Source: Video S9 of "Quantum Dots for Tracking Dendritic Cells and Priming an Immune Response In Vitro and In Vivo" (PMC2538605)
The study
The authors use quantum dots (QDs, bright fluorescent nanoparticles) to label and image mouse dendritic cells (DCs) in culture and in lymph nodes, and test QDs as carriers of antigen.

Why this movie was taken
To locate in situ-labelled DCs relative to B cell follicles. BALB/c mice received transferred BALB/c B cells stained with CMAC (blue). A day later they were injected under the skin of the lower flank with CFSE (green dye) and QDs (red) mixed in complete Freund's adjuvant. Another 24 h later, draining lymph nodes were removed, kept in oxygenated medium at 37°C and imaged by two-photon microscopy; several z sections were combined for each time point. Green marks cells carrying CFSE, red marks QDs, and yellow to orange means both overlap. Single panel; the printed clock runs from 00:00 to 33:30, read as min:s (the format is not stated). No scale bar is visible in the frames supplied.

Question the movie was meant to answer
Where are the CFSE- and QD-labelled cells relative to the blue B cells, and how, if at all, do they move or change shape over time?

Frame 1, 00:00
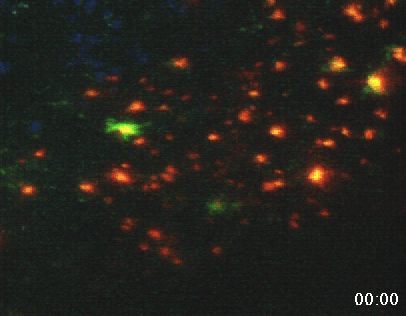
The draining lymph node here is receiving material from inflamed skin. In other work, an adjuvant injected into skin sent migratory cells into the node within a day; DCs were the largest group, with lymphocytes, macrophages and a few neutrophils among them [PMC6460458]. Small particles can also drain freely and be taken up by resident phagocytes. B cells gather in follicles, next to the T-cell zone and beneath the subcapsular sinus. CFSE binds covalently to proteins and tends to fill the cytoplasm, whereas QDs taken up by cells collect in endosomes and lysosomes, so CFSE shows cell shape and QDs show cargo. The experiment asks where these carriers settle relative to the follicle and whether they move.

At the start, the CMAC-labelled B cells form a loose, dim cluster at one corner, probably part of a follicle, although only transferred B cells are marked. QD-laden compartments lie mostly outside that cluster, as many discrete puncta of varied size, and a few reach its edge. Near it, one CFSE-rich cell is elongated and irregular, consistent with a DC, and its core overlaps strong QD signal. On the side away from the B cells, two large QD bodies carry CFSE fringes, suggesting co-uptake; the other very bright bodies show none, and strong QD signal alone can look like overlap. Most puncta show no cell outline, so they could sit in DCs, macrophages or other phagocytes. Movement cannot yet be judged.

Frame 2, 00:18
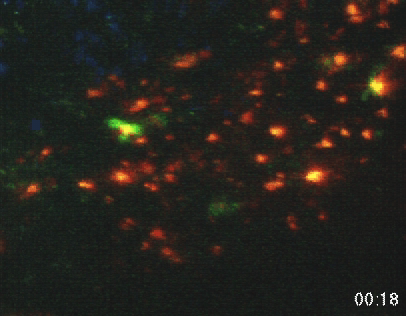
The CFSE-rich cell near the B cells is reshaping without travelling. Its body stays put, while the arm pointing toward the B-cell side becomes blunter and thicker and a short process on the opposite flank stands out more clearly. If the clock is min:s, this took 18 seconds, which fits the actin-driven membrane probing known from lymph-node DCs. Its core still overlaps strong QD signal, so it probably carries cargo, although a neighbour above or below it could overlap in the combined z sections.

The specimen or stage most likely moved while these sections were being collected, because faint copies of many bodies appear beside them, offset by about the same distance and direction. The faint CFSE patch with QD signal next to the CFSE-rich cell and the apparent lengthening of a QD body at the B-cell edge fit such copies, so neither is good evidence for an arriving cell or for spreading vesicles. The main QD puncta keep their places, so their host cells look largely sessile so far. The dim CMAC-labelled B cells remain in their corner, but individuals cannot be tracked reliably.

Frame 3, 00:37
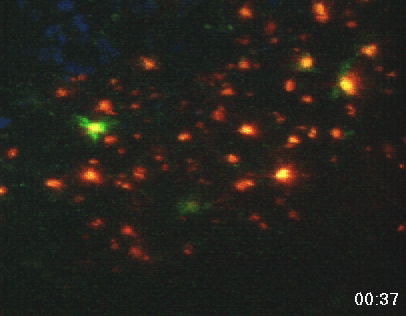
The whole tissue jumps sideways as one: the CMAC-labelled B cells, the CFSE-rich cell and the QD puncta move together by nearly the same amount, so this is specimen or stage movement, not migration. Relative to its neighbours, the CFSE-rich cell stays in place but reshapes from an elongated body into a more star-like one, with a slim arm toward the B-cell side, a shorter one on the opposite flank and a blunt one below. Its QD-overlapping core holds the centre, consistent with cargo near the cell body while actin probably drives the periphery.

Farther from the B cells, CFSE now surrounds one QD-rich core where it had lain mostly to one side. The brightest double-labelled body keeps dim CFSE extensions on both sides, consistent with a cell around its cargo. Changes in sampled depth could contribute.

The faint patch beside the CFSE-rich cell has gone and the QD body at the B-cell edge is compact again, as expected once the tissue is still.

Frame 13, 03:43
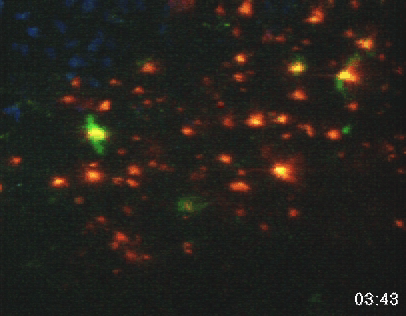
The carriers remodel and make short local movements, so my earlier "largely sessile" description of the QD hosts was too broad. Between the brightest double-labelled cells, one QD-laden body shifts steadily toward a larger QD neighbour, roughly halving the gap, while other bodies hold their places; whole-tissue drift cannot explain this. Nearby, two QD bodies meet within about the first minute and stay joined, either as compartments converging in one cell or as two cells touching.

The CFSE-rich cell beside the B cells stays anchored, but its star shape passes through a hooked form into a slender body that swings upright, with processes at both ends. It spreads over the QD punctum beside it, which is then no longer separate; uptake is possible, but overlap in depth is equally plausible. The far double-labelled cell extends clearer CFSE arms from its cargo-rich core, as a DC would.

CMAC-labelled B cells are rearranged, consistent with follicular motility, though their paths cannot be followed.

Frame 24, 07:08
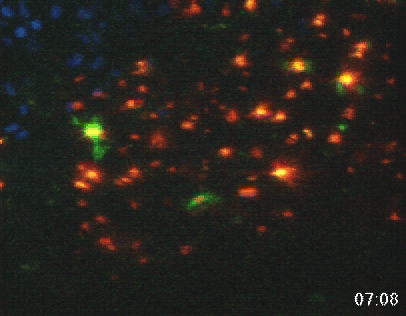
The CFSE-rich cell beside the B cells completes a cycle of extension and withdrawal without relocating, as expected of a probing DC. It stretches into a long rod whose lower end reaches the QD body beneath it, then thickens around its QD-overlapping core and regrows an arm toward the B cells. The lower process thins, then pulls back, leaving a gap. Protrusion by actin and retraction by myosin are probable drivers; the contact may be only overlap in depth.

The QD hosts differ in motility. One body steadily closes on that lower QD body, while another travels away from the B-cell edge. Farther off, a third stretches slowly, tilts and separates into two, either cargo pulled apart within one cell or two cells parting.

The far double-labelled cell retracts its long upper arm early and its lower arm later. CMAC-labelled B cells appear sharper, perhaps from sampled depth, and a few now border QD bodies; brief antigen-sampling contact is possible but unproven.

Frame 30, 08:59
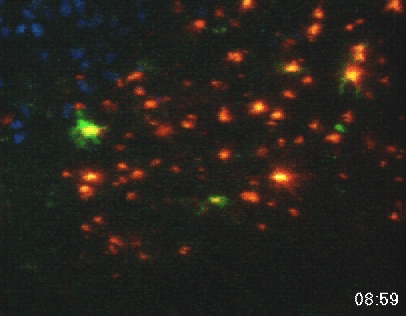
The CFSE-labelled cells now show two behaviours: probing in place and a real step. The CFSE-rich cell beside the B cells withdraws its lower process over about a minute, then swings an arm toward the B-cell side and finally spreads into a broad, ragged sheet while its core holds. It is probably redirecting actin-driven protrusion as myosin pulls back the old process.

A second CFSE-rich cell, deeper among the QD hosts, shifts its QD-overlapping core forward along its long axis. Its rear thins to a wisp and the cell becomes compact, resembling amoeboid rear retraction; neighbours barely move, so drift is excluded.

The QD body leaving the B-cell edge keeps a steady course. In a cluster among the double-labelled cells, one body divides into two and its neighbour moves away, whether as vesicles in one cell or as separate cells. B cells keep rearranging, and some of their earlier appositions with QD bodies end, favouring passing contact or chance overlap there. One B cell, however, stays beside the same small QD body throughout, just beyond the CFSE-rich cell, so not every apposition is fleeting.

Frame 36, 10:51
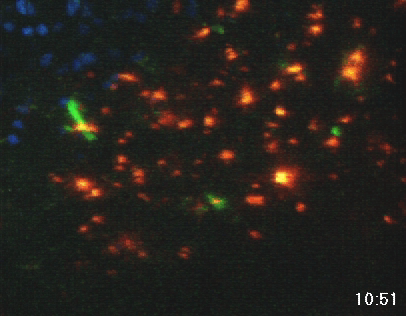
The CFSE-rich cell beside the B cells trades its broad sheet for a polarised rod. The arm toward the B-cell side persists and thickens while the ragged lower edge withdraws over about a minute; the cell then slims, keeping a short opposite process and adding a small side process. Its core barely moves, so this is more probing in place, probably actin sustaining one protrusion while myosin draws in the rest. The arm's tip now borders a CMAC-labelled B cell, but combined z sections cannot prove contact.

The second CFSE-rich cell broadens and tilts without advancing, so its earlier step was not the start of sustained migration. The far double-labelled cell withdraws its CFSE arms as its two QD bodies draw together.

Among the other QD hosts, one body moves steadily toward the B-cell side past a stationary neighbour. The pair below the CFSE-rich cell pivots while staying close, as linked cells or compartments within one cell might.

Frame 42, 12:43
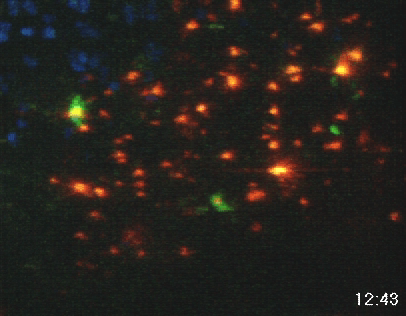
The CFSE-rich cell beside the B cells now shifts its core instead of only moving its edges. Its arm toward the B cells broadens first. Over roughly the last minute, its main QD-overlapping centre moves into that arm while the lower body draws in, leaving a compact cell with a small QD punctum at its trailing end. Nearby bodies barely move, so the cell is probably contracting its rear and pulling its cell body forward, although vesicles moving inside it or a QD cell entering the sampled depth could look similar. The core's long anchorage was therefore temporary. The B cell at its arm tip still borders it about 40 seconds before the end; then the bright core moves over that spot and hides any CMAC there, so it is unclear whether the B cell left.

Two QD bodies in the middle of the field move steadily toward the B-cell side past stationary neighbours, which suggests motile hosts. The far double-labelled cell puts out a CFSE process again as its QD bodies become more distinct. The second CFSE-rich cell stays put and extends a side foot at the end.

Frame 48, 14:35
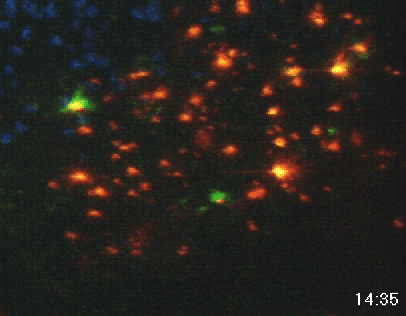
The CFSE-rich cell beside the B cells consolidates its step. It draws in its old rear, then rebuilds its front sideways. Its lower body thins to a fine tail as arms extend on both flanks. The tail then disappears, and the cell ends as a broad-based body with one process toward the B cells. The QD punctum at its former trailing end stays behind as the core moves slightly away, so it is more likely outside this cell than the cargo I implied. CMAC-labelled B cells border its flank and that QD punctum, and they hold these places for the last half-minute or more. The one at the flank emerges close to where the arm tip had met a B cell, so it may be the same cell. Depth overlap remains possible.

The second CFSE-rich cell withdraws its side foot, spreads briefly, then rounds up, probably through cortical contraction. One mid-field QD body keeps advancing, faster near the end, and joins a cluster. In the pair below the first cell, one body moves away while the other holds, weakening my linked-cell reading. The far double-labelled cell's QD bodies separate along a thin QD bridge, suggesting stretching within one cell or lingering contact between two.

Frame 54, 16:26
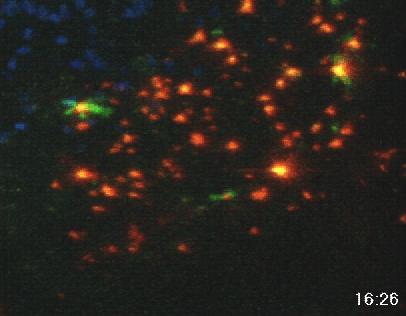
The CFSE-rich cell beside the B cells redirects its protrusions again, this time away from the B-cell side. It draws in the process pointing toward the B cells within about 40 seconds, spreads along its flanks, then grows one long arm toward the QD hosts. Its core barely moves, so its earlier step has not become sustained migration. A CMAC-labelled B cell still overlaps its opposite flank.

The second CFSE-rich cell unrounds into a thin spindle with its QD signal near one end, so its rounding was reversible. The far double-labelled cell first shows CFSE between its two QD bodies, then extends arms on both sides of the larger one; this modestly favours a shared cell, but touching cells remain possible.

Near the B-cell edge, an elongated QD body becomes compact and joins a cluster as another approaches, slows and stops. A faint B cell stays among these bodies for over a minute, suggesting lingering contact or depth overlap.

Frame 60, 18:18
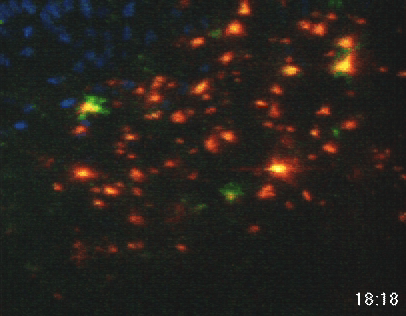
The CFSE-rich cell beside the B cells takes another short step, now away from them. Its long arm toward the QD hosts persists for about a minute, then broadens as the opposite end draws in, and the QD-overlapping core shifts into the former arm. The arm tip barely advances and neighbouring bodies hold their places, so the cell probably anchors its front and pulls its rear up by myosin contraction. A CMAC-labelled B cell remains where this rear withdrew, so their overlap was not a lasting attachment. With its earlier step in the other direction, this suggests local patrol.

The second CFSE-rich cell first stretches its spindle, then retracts to its QD-bearing end and spreads. The faint CFSE patch behind it was already there and stays in place, so it is not material newly shed by this retraction.

Two mid-field QD bodies converge, fastest midway, and then stay touching; another moves away from the B-cell side, so host motility shows no common direction. The far double-labelled cell's QD bodies draw closer with CFSE still between them, strengthening the shared-cell reading.

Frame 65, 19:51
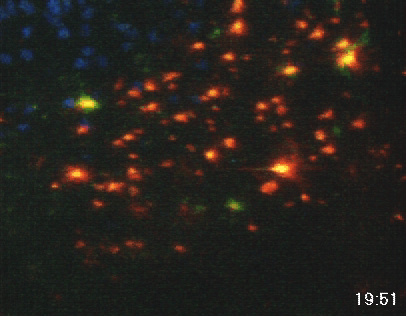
The CFSE-rich cell beside the B cells resumes probing after its step. It first withdraws the spread toward the QD hosts, then raises a tall arm toward the B-cell side that lasts roughly 40 seconds. It collapses this arm into a compact body with strong CFSE and QD overlap, probably by actin loss and myosin contraction. One CMAC-labelled B cell stays beside its flank and another beside the QD body below. Such lingering could permit antigen sampling, but overlap in depth remains possible.

The second CFSE-rich cell draws in its spread edges and glides steadily away from the B-cell side while nearby bodies do not share its course, so it takes another real step.

The two mid-field QD bodies I described as staying touching now round up and part, favouring brief contact between two cells. Another QD body moves away from the B-cell side past a stationary neighbour. The far double-labelled cell's QD bodies draw still closer as it extends a CFSE arm, again consistent with one cell.

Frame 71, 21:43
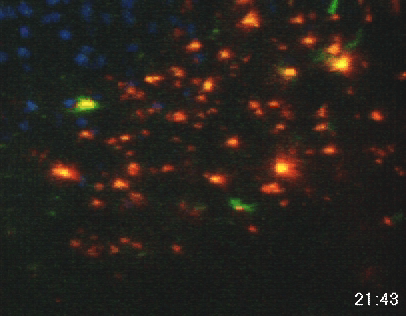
The CFSE-rich cell beside the B cells probes again, redirecting its membrane while its core holds. It spreads toward the B-cell side, thins that extension to a wisp, then replaces it within about 20 seconds with a flank process along a lingering CMAC-labelled B cell, ending lens-shaped. Actin growth is probably switching sites; contact remains unproven.

The second CFSE-rich cell stops gliding. It puts out a long side process, then broadens, with only a small QD punctum at its edge.

A mid-field QD body travels steadily away from its stationary former partner, supporting separate hosts. The large QD body at the node's lower B-cell flank also creeps outward and elongates, so even heavily loaded hosts can move. Another QD body gradually reaches a small CFSE patch, suggesting cell contact, convergence within one cell or overlap in depth.

The far double-labelled cell swaps its lower CFSE foot for a B-cell-side process and shifts its core slightly that way, while a slender CFSE process brightens nearby.

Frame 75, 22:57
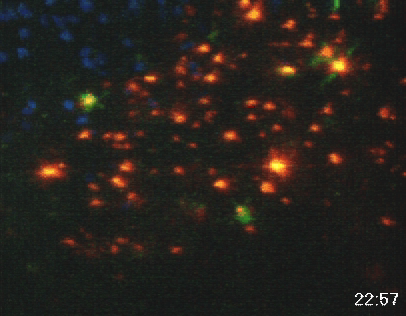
The CFSE-rich cell beside the B cells shifts from probing to rounding up. It withdraws the flank process along the lingering CMAC-labelled B cell, briefly extends the opposite side, then draws in to a compact body with faint wisps. The B cell stays put and a gap opens, so their apposition was not lasting. Cortical contraction is probable, though part of the cell may have left the sampled depth.

The second CFSE-rich cell stretches, then gathers its cytoplasm away from the B-cell side toward a QD body. Its QD punctum hardly moves and ends at the rear, suggesting trailing cargo or an overlapping neighbour.

The large QD body at the lower B-cell flank keeps creeping outward, confirming directed movement. A mid-field QD body gradually leaves a small punctum behind, perhaps from a stretched rear. Another parts from its CFSE patch, favouring brief contact or depth overlap over convergence in one cell.

The far double-labelled cell regrows a lower CFSE process over the last 40 seconds.

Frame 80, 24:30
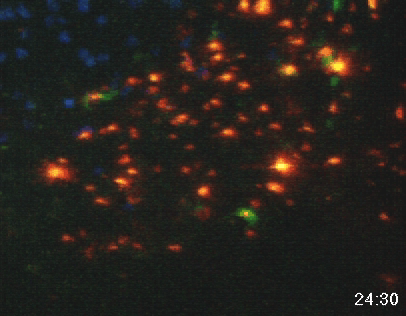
The CFSE-rich cell beside the B cells reverses its rounding and polarises away from them. Over about a minute it elongates gradually, and a thin CFSE arm reaches toward the QD hosts while its QD-overlapping core stretches along the same axis but hardly advances. This fits fresh actin-driven protrusion. Its total CFSE signal meanwhile falls to roughly a quarter of its 21:43 level, so the cell is probably also flattening or leaving the sampled depth. One CMAC-labelled B cell still sits near its rear, while another now overlaps the QD body below, perhaps touching it.

The second CFSE-rich cell flattens into a crescent around its QD punctum. The punctum now lies within the CFSE, so it is more likely cargo than the overlapping neighbour I considered.

Two mid-field QD bodies move past slower neighbours in divergent directions: one travels steadily toward the B-cell side, the other away from it, fastest midway. This supports independently motile hosts. The large QD body at the lower B-cell flank pauses, then turns and starts back the way it came, so its host changes direction. The far double-labelled cell withdraws most slender arms, keeping CFSE between its QD bodies and a short lower remnant.

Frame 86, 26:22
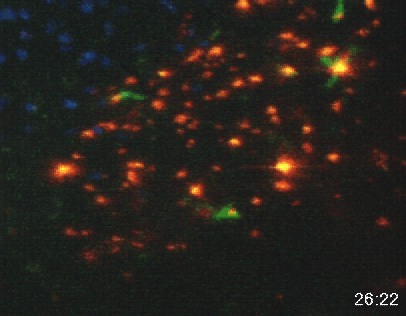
Both CFSE-rich cells now move their cores. The one beside the B cells turns its new arm into a real step: the arm first swells into a blunt front on the side toward the QD hosts, the old rear toward the B cells disappears, and the QD-overlapping core follows at the trailing end. The front then thins into a slender arm. The core moves well beyond the slight tissue drift, so actin-driven protrusion followed by myosin rear contraction is likely.

The second CFSE-rich cell loses its crescent, stretches into a spindle and advances toward a dim QD body, ending as a wedge. Its QD punctum travels with it, strengthening the cargo reading.

Two mid-field QD bodies merge within about 40 seconds, then part along a new axis, favouring a passing encounter between hosts. The CMAC-labelled B cell over the lower QD body slides to its flank but does not leave it, so this apposition is more sustained than a passing one, although depth overlap remains possible. The large QD body at the lower B-cell flank keeps moving back from its outward excursion. The far double-labelled cell rebuilds a lower CFSE process continuous with its core.

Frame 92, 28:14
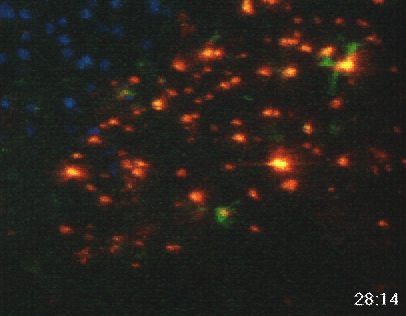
The CFSE-rich cell beside the B cells ends its step by contracting. It withdraws its slender front over about a minute while its core moves up into the arm's base, then dims to a small, mottled patch. Probably actin support was lost and myosin drew the cell in, but both CFSE and QD signals weaken, so it may also be leaving the sampled depth. A CMAC-labelled B cell now overlaps it.

The second CFSE-rich cell exchanges its wedge for a rounded body with one thin arm. CFSE now surrounds its QD punctum, further supporting internal cargo. The far double-labelled cell becomes clearly dendritic: it keeps its flank process, grows a new upper one late and thins its lower one.

One QD body travels steadily from the B-cell side toward a mid-field cluster, indicating a motile host. Elsewhere, a QD pair gradually pivots without separating, as compartments within one turning cell or two touching cells might.

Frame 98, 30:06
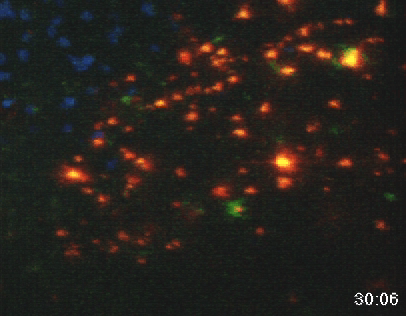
The second CFSE-rich cell migrates again. It draws in its thin arm, stretches sideways into a rod, then broadens around its QD punctum farther from the B-cell side. Core and cargo advance beyond the slight tissue drift, consistent with actin-driven extension followed by rear contraction. A neighbouring QD body travels the same way, faster later on. It dims and then partly recovers, probably because it also moves in depth.

The far double-labelled cell loses its dendritic form. Its lower process goes within about 40 seconds, and its CFSE gathers around a compact, bright core, suggesting cortical contraction. The CFSE-rich cell beside the B cells regains some CFSE but little QD overlap, so its cargo core may have left the sampled depth.

Two mid-field QD bodies part slightly, then merge. Another pair separates steadily with a CFSE strand between them, suggesting one stretched cell or two in contact. Some CMAC-labelled B cells draw together in the follicle-side cluster.

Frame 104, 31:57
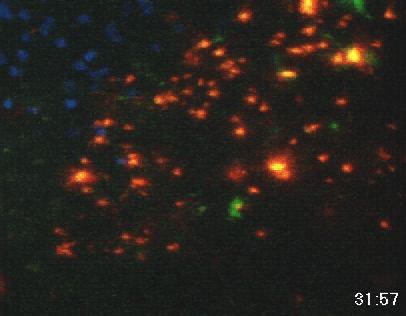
Several QD-loaded hosts rearrange independently while the CFSE-rich cell beside the B cells fades to a thin wisp within about 40 seconds, so its recovery did not last; it has probably flattened or left the sampled depth. The second CFSE-rich cell stops advancing and draws into a narrower body around its QD punctum. Its larger QD neighbour moves away, fastest near the end, while growing dim and diffuse, again suggesting movement in depth.

The brightest mid-field QD body steadily fuses in outline with the one below it, whereas another QD body stretches and separates into two. Cargo rearrangement within one cell or contact between hosts could explain either. The far double-labelled cell's QD neighbour closes on its core as CFSE shifts to the opposite flank. Nearby, a CFSE-rich cell comes back into view at the edge of the field, where CFSE-rich processes had shown on and off until about 27:20, then spreads and extends a process. It may be the same cell moving in and out of view.

The CMAC-labelled B cells that drew together now part, indicating a passing encounter; another approaches a QD body.

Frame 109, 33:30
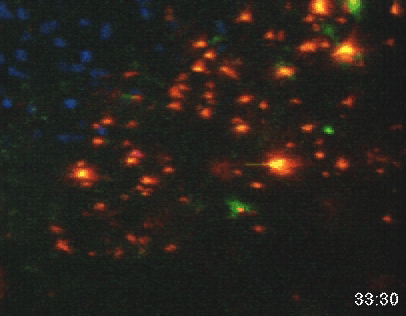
The carriers end the movie still remodelling locally, with no collective migration toward the B cells. The second CFSE-rich cell stays narrow for about a minute, then spreads into a broad, angular shape around its QD punctum, probably by renewed actin protrusion. Its QD neighbour keeps receding and blurring, consistent with movement in depth.

A CMAC-labelled B cell reaches and overlaps the QD body it was approaching, and another remains beside the QD body below the first CFSE-rich cell's old position, where CMAC has stayed close for many minutes. Antigen sampling is possible, but combined z sections cannot prove contact. The CFSE-rich cell beside the B cells reappears only as a slim streak with QD at one end, favouring changes in depth or flattening over permanent departure.

The far double-labelled cell's two QD bodies become one outline, supporting a shared cell. Elsewhere, one QD body stretches into a curve and splits, while a mid-field group realigns into an upright chain. The large QD body at the lower B-cell flank is back where it stood before its outward excursion.

Overall, most carriers remain outside the labelled B-cell cluster, with some at its edge.

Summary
In this draining lymph node, QDs report cargo, CFSE outlines some cells that took up injected material, and CMAC marks only the transferred B cells. At 00:00, most QD bodies lie outside a loose B-cell cluster, probably part of a follicle. The CFSE-rich cell beside that cluster mainly probes in place, changing from star to rod to ragged sheet (00:37–08:59). It then steps briefly toward the B cells (12:43) and away from them (18:18, 26:22). Its CFSE signal falls steeply from about 22:00 and it ends as a slim streak (33:30), probably through flattening or movement in depth. A second CFSE-rich cell alternates spreading and rounding with short advances around its QD cargo (08:59, 19:51, 26:22, 30:06). The far double-labelled cell repeatedly extends and withdraws arms. QD hosts vary from stationary to steadily moving, with no shared direction; one heavily loaded host moves out and back (20:00–33:30). This resembles local DC patrol, probably driven by actin protrusion and myosin contraction, but neither protein is labelled. Many B cells rearrange, but at least one holds its place for the last 15 minutes.

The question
The movie answers the question partly. Position is fairly clear: labelled B cells concentrate in one corner throughout, while most QD- and CFSE-carrying cells lie outside it, with a few at its edge. Carriers do move. CFSE-rich cells reshape within tens of seconds and take short steps, and QD bodies travel, meet and part, yet tracked QD bodies show no average movement toward the B cells. The whole-field jump at 00:18–00:37 is specimen or stage movement. True follicle boundaries, contact and DC identity remain unresolved, because only transferred B cells are marked, z sections are combined and no DC marker is shown. Without a scale bar, speeds cannot be given.

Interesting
First, most QD bodies show no visible CFSE outline: at five times across the movie, only 1–4 of 68–88 bright QD bodies lay beside clearly CFSE-dominant signal, although the two labels were injected together. This could mean separate delivery routes, such as free drainage to resident macrophages, or CFSE too dim to detect. Hosts need not all be DCs: after another adjuvant, cells reaching the node from skin included neutrophils and macrophages as well as DCs [PMC6460458]. Staining for CD11c, CD169, Ly6G and migratory-DC markers, and blocking CCR7, would help.

Second, the CFSE-rich cell near the B cells alternates anchored probing with steps in opposite directions (12:43, 18:18), suggesting local patrol at a possible follicle border. Confidence is moderate, from one cell; volumetric tracking of many cells, with and without a myosin inhibitor, would test it.

Third, CMAC stays within about a cell width of one QD body near the CFSE-rich cell from about 13:20 to 33:30, although more than one B cell may take turns. Another B cell stays beside the CFSE-rich cell's flank and holds that place after a gap opens (18:18–33:30), and a third reaches a QD body at the end. Some appositions are therefore sustained, which could reflect antigen sampling, a shared niche, an unhealthy non-motile B cell or depth overlap; confidence is low. Single-plane imaging comparing antigen-specific with nonspecific B cells, plus calcium reporters and a viability dye, would test it.

